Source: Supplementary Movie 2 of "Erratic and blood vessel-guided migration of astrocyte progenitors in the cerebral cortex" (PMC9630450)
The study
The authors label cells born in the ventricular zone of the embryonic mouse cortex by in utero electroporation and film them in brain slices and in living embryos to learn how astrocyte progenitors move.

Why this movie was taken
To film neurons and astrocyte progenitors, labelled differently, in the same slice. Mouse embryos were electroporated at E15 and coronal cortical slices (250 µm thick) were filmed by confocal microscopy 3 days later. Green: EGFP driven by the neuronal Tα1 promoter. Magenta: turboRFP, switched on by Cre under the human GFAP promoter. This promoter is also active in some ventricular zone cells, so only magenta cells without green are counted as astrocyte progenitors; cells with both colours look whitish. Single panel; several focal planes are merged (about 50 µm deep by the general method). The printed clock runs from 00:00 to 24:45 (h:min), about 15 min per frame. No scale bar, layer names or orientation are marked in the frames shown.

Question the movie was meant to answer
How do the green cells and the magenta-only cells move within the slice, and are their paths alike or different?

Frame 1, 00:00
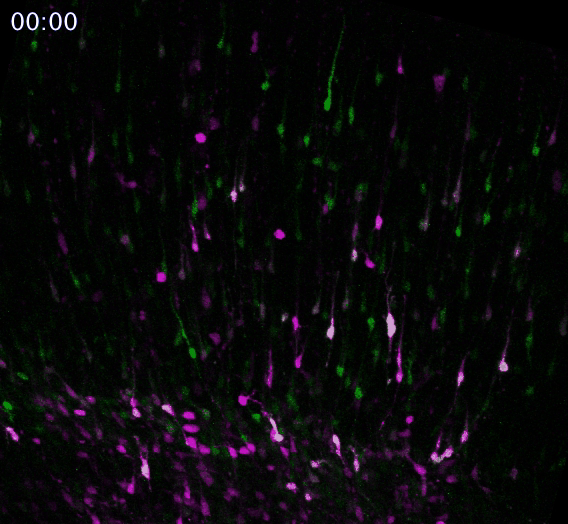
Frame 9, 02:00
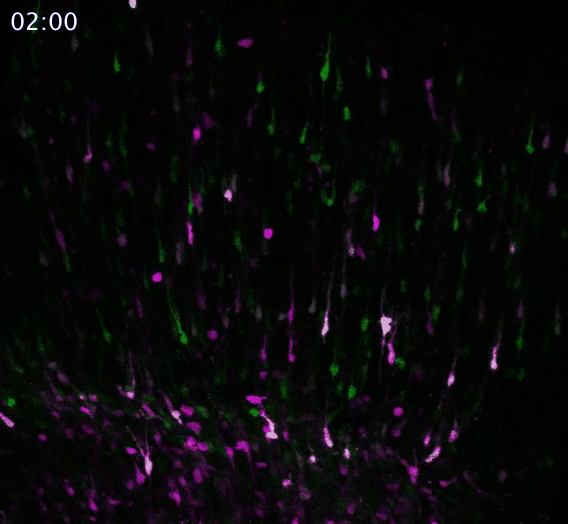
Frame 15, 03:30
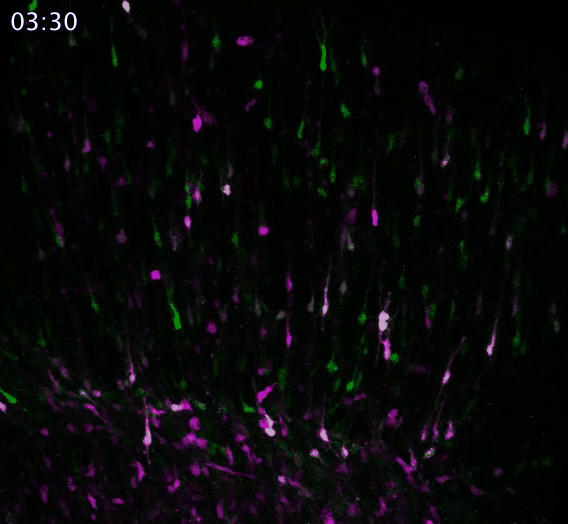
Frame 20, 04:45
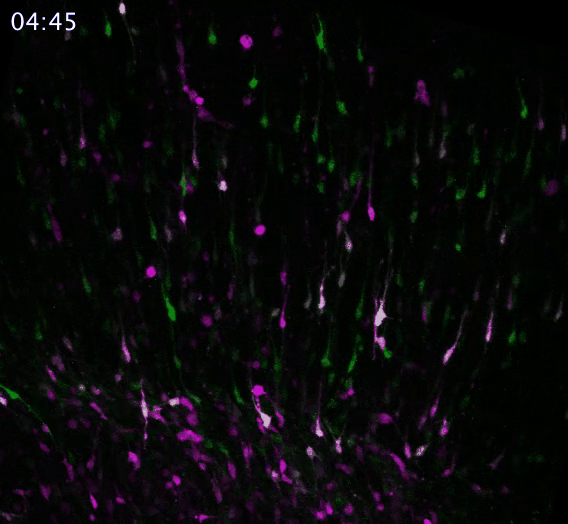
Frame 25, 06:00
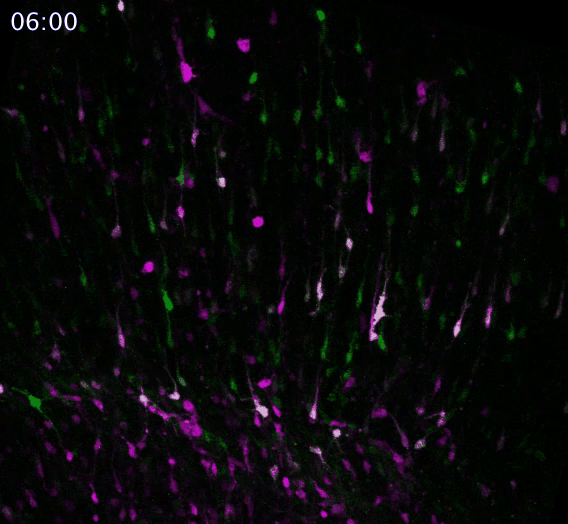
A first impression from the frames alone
Putative astrocyte progenitors move in both radial directions and sideways through tissue where neurons climb almost one way. The frames show turboRFP-only cells climbing, descending, sliding sideways and changing axis beside neuron-like cells that mostly follow pia-ward processes. The earlier automatic tracks gave 51% pia-ward shifts for turboRFP-only cells, 85% for Tα1-EGFP cells and 78% for double-labelled cells. The groups did not separate near the ventricle. Both populations share the same tissue, so a cell-intrinsic difference in guidance or adhesion is a reasonable inference. Reversals within one track were not clearly more frequent, so the evidence supports a broader direction mix, not a proven random walk.

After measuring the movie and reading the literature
Astrocyte precursors stray more than climbing neurons
In one slice of embryonic mouse cortex, cells counted as astrocyte precursors mostly still head for the brain surface but stray sideways or backwards and reverse more often than neurons, which is the main result of the paper the movie comes from.

Tests this movie cannot supply come first: staining of the filmed cells, depth-resolved tracks and vessel or radial-fibre labels. Nobody can say from it what any single cell was or what it crawled on. One measurement also went against a general claim: near the ventricle, direction does not separate the classes (77/119 magenta-only, 19/26 double-labelled, 6/9 green within 45 degrees of up), although only ten green tracks lie there.

Above that border the first reader's observation holds. Without drift correction, 46 of 69 moving magenta-only tracks head within 45 degrees of straight up, against 66 of 73 double-labelled and 66 of 76 green. Most magenta cells therefore still climb; only 7 of 69 go down. The field may slide upwards by up to 50-65 px in a day, an estimate fed by the migrating cells. Taking all of it away gives 23/64, 40/67 and 46/66, so the gap is robust and the percentages are not. It also survives longer tracks, stricter colours, a shared depth band and matched shift (26/40 vs 39/43).

The first reader was too cautious about reversals. At hourly steps above the border, magenta tracks reverse in 38 of 243 turns (26 of 66 tracks), double-labelled in 12 of 312 and green in 4 of 293. With full drift and a stricter step the gap shrinks to 14/64 against 6/75 and 4/63. One cell clearly turns sideways and slides about 50 px. Tracker swaps were not counted by hand.

Movie 1 shows the same pair of behaviours in one traced cell each. The other three movies opened lack a neuron comparison.

The source paper reports exactly this. Fig. 1g plots this movie's tracks and Fig. 1h the wider directions of magenta-only cells. Its supplement gives small turns in 49.5% of erratic and 75.8% of radial steps in other slices; I find 132/243 and 230/293 here. Photoconversion and Olig2 staining tie erratic cells to astrocytes. About half of migrating progenitors in the plate follow vessels in its Fig. 3e, so some magenta movement here may too.

A cell-intrinsic difference in guidance or adhesion fits the paper's gene lists but is untested here; a different substrate would look the same. The observation is confirmed above the border, its mechanism open, and nothing is new beyond a drift caveat.

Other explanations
Drift or slice deformation creates the contrast: 0.04. It moves absolute numbers (46/69 to 23/64) but not the class gap.
Slow cells plus localisation jitter: 0.04. Magenta movers shift less, but with net shift matched 26/40 vs 39/43 remain, and with a 5 px gate reversals are still higher.
Tracker swaps in crowded magenta areas: 0.05 as main cause; the contrast sits in the sparser upper zone, but swaps could inflate deep turning and were not counted by hand.
Mixed identity (weak-EGFP neurons, oligodendrocyte progenitors, dying round cells): likely for a minority; the strict cut-off widens rather than closes the gap (11/21 vs 58/67), which argues against dim neurons as the cause.
Vessel guidance: not testable, vessels unlabelled. The paper finds 51% of 168 migrating progenitors in the CP vessel-guided (Fig. 3e), so part of the magenta movement here, including straight climbs, may be vessel-guided.
Different substrate rather than cell-intrinsic difference: about 0.4 as contributor; not separable here.

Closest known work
PMC9630450 (opened): same movie, same comparison, same conclusion, plus fate and Olig2 identity. Left as new: only drift bracketing and turning counts for this two-colour movie, which are technical.
PMC11717811 (opened, passages): neonatal GLT1-reporter glial progenitors in slices; separates lateral from radial migration and cites erratic then vessel-guided movement; no neuron comparison in passages read.
PMC1950908 and PMC3236753 (not opened, search openings only): interneuron migration; different cells.

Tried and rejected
First drift call failed on a library argument, redone. Frame edges as drift landmark: nearly fixed, uninformative. Full texture drift as truth: fed by migrating cells, kept only as a bound. One automatic descending track: ambiguous cluster. Not run: hand-curated tracking, 3D tracks, staining of this slice, vessel overlap; data for the last three are absent.

